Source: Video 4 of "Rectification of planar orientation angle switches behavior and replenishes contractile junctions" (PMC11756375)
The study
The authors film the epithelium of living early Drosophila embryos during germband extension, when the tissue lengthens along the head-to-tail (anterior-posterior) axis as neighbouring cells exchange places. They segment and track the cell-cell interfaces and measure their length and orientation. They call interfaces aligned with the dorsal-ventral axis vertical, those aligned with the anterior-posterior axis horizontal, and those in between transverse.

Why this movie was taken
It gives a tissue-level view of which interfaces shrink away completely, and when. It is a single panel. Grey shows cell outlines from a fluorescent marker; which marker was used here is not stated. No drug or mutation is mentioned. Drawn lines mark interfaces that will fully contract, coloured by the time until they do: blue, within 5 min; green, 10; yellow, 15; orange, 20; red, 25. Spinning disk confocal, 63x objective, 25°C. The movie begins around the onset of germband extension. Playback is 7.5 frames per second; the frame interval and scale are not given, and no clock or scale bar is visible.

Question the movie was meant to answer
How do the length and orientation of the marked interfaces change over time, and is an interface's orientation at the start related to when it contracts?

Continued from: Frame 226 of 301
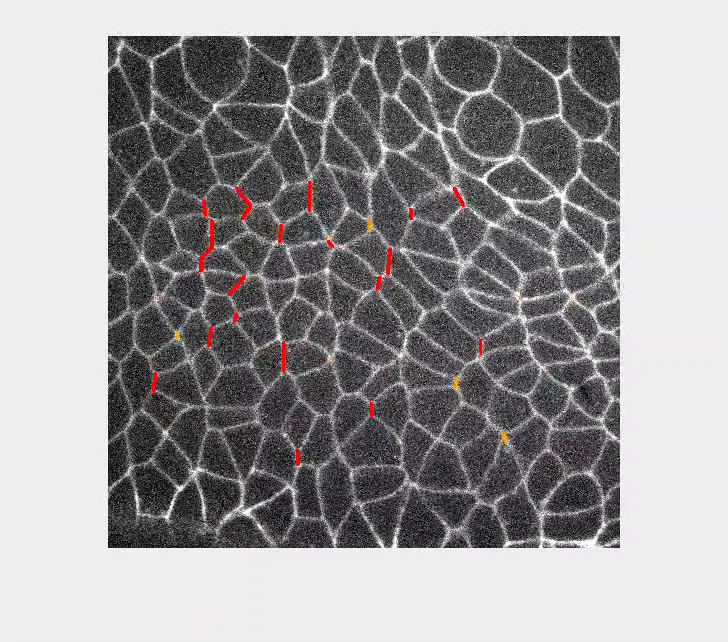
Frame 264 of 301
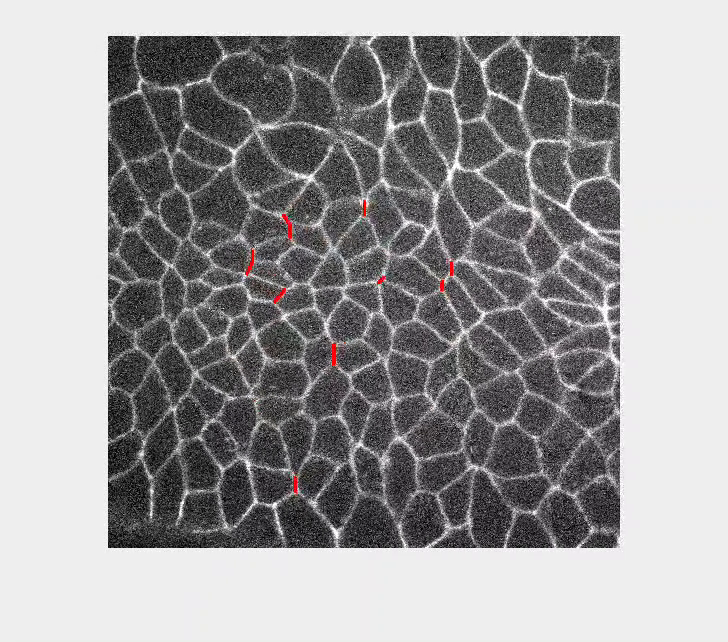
The germband exhausts its 20-minute class and consumes about half of the 25-minute interfaces, so contraction is in its last marked wave. Steep interfaces keep shrinking: two lose about half their length and another about 30%.

Vertical alignment is common but not required. The oblique central interface still lies about 37° from vertical yet shortens by roughly 30%, and a second one near the rounded cells disappears without steepening. In a bent pair, the upper interface nearly halves without turning, while the lower swings to vertical and holds its length, probably through a pull on their shared vertex.

Marked cells spread about 11–14% head to tail and narrow 9–15%, so convergent extension continues.

My suspicion of mitosis is now supported: one rounded cell beyond the tracked region elongates, pinches at its middle and becomes two. In other work, such cells divide in mitotic domains of cycle 14. Division may reshape neighbours locally, but it lies outside most marked contractions and is unlikely to drive them.

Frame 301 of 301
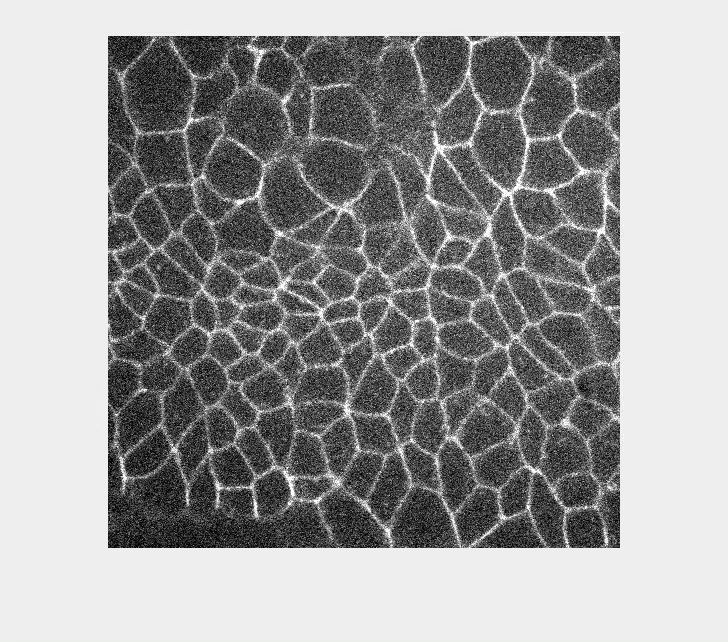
The germband finishes its last marked contractions: every remaining 25-minute interface is gone. The steep pair at the flank shortens, then closes into a vertex at the ends of two elongated cells. Two longer vertical interfaces, one dorsal and one central, each collapse steadily over about ten frames, under a minute. The oblique central interface I followed keeps its tilt of 35–45° while shrinking and steepens only as it becomes a stub, so turning often precedes late contraction but is not required. Brief, tiny horizontal marks are probably transient contacts or uncertain vertices.

Landmarks still spread about 8% head to tail and narrow 5–9%, more slowly than earlier in the movie, so extension is slowing but has not stopped. The empty overlay reflects the end of tracking, not exhausted contractility.

Dorsal to the tracked region, mitosis is spreading. Two more large rounded cells elongate, pinch at the middle and each become two, and others remain rounded beside blurred outlines. In other work, cells of a mitotic domain divide together in cycle 14 [PMC9262390].

Overall, steep and short starting interfaces tended to vanish first; oblique ones lasted longer, often lengthening or rotating as neighbours collapsed. Pulling through shared vertices remains an inference.

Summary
The germband lengthens because its cells lose contacts aligned with the dorsal-ventral axis and become inserted between former neighbours. In other work, polarised myosin II drives this, helped by a pull from the invaginating endoderm [PMC11081494]; here only cell outlines are visible. No clock is shown, but the class endpoints give 5 s per frame, and a companion movie of the same length runs to 25 min.

At onset, the 5- and 10-minute interfaces are mostly steep and often short, while later classes include more oblique ones. The last marks of the classes vanish at frames 56 (4.6 min), 118 (9.8 min), 177 (14.7 min), 240 (19.9 min) and 300 (24.9 min), as their definition requires. Meanwhile, many late interfaces lengthen or turn as neighbours collapse, perhaps through pulling on shared vertices, and then shrink. Marked cells already spread head to tail and narrow dorsoventrally by frame 66, do so fastest around frames 95–136 (roughly 5% per minute), and at about half that rate by the end. The sheet first drifts ventrally; from about frame 120 it moves at least as fast along the head-to-tail axis, and the ventral drift has nearly stopped by frame 170. New separating contacts are clearest at the flank (frames 118–170) and in the central chain (frames 87–170). Between frames 66 and 68 outlines and interface geometry jump within seconds, probably a change of focal depth, so events dated there are unreliable.

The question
Partly answered. In frame 1, median tilt from vertical rises across the classes: about 10°, 12°, 17°, 23° and 33° for 5, 10, 15, 20 and 25 minutes (68 interfaces; rank correlation 0.42). Most early interfaces are near vertical; late ones range from vertical to about 65°, so none is truly horizontal. Early interfaces mainly shorten. Many later ones first hold their length, lengthen or rotate toward vertical (frames 39–170), then contract (frames 151–301). Among long-tracked 20–25-minute interfaces, median tilt falls from about 15–18° six minutes before loss to about 2–10° two minutes before. The relation is a tendency: several 15–20-minute interfaces and one 25-minute interface start within about 18° of vertical, some turn away, and one central interface shrinks while still about 40° off (frames 226–270). Starting length is a strong confounder: it correlates with class better than angle does (0.56), though angle still matters at matched length (about 0.37). Interfaces that never contract are unmarked, many late ones were first tracked mid-movie, and this is one embryo, so a full measured dataset is needed.

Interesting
1. Contraction passes down a central chain. Once intervening links collapse, three 20-minute interfaces lie nearly end to end, then vanish in order at about frames 168, 187 and 196. Tension in one member may delay or prime the next. The sequence is fairly sure, the mechanism unsure: in other work, the two vertices of a contracting interface move independently, which argues against simple line tension [PMC6037471]. Imaging myosin and tracking each vertex while laser-cutting one member would test it.

2. Some collapsed junctions persist as compact vertices before cells separate; one new central contact opens, partly closes, then grows (frames 95–160), and tiny contacts appear and vanish. Resolution may be a separate, partly reversible step. Confidence is low to moderate, since segmentation fails at this size. In other work, rosette centres contain several separable vertices marked by Sidekick, and exchanges are probably delayed without it [PMC6894751]. Higher-resolution imaging of E-cadherin and Sidekick, with and without that protein, would help.

3. Large rounded cells appear dorsal to the tracked region from about frame 198. One divides at frames 231–240 and two more at frames 260–278. Division may squeeze or reorient adjacent cells late in extension. The divisions are fairly certain, their mechanical effect speculative. A histone marker would confirm mitosis, and *string* mutants, since *string* sets the pattern of these divisions [PMC9262390], would show whether neighbouring interfaces behave differently.

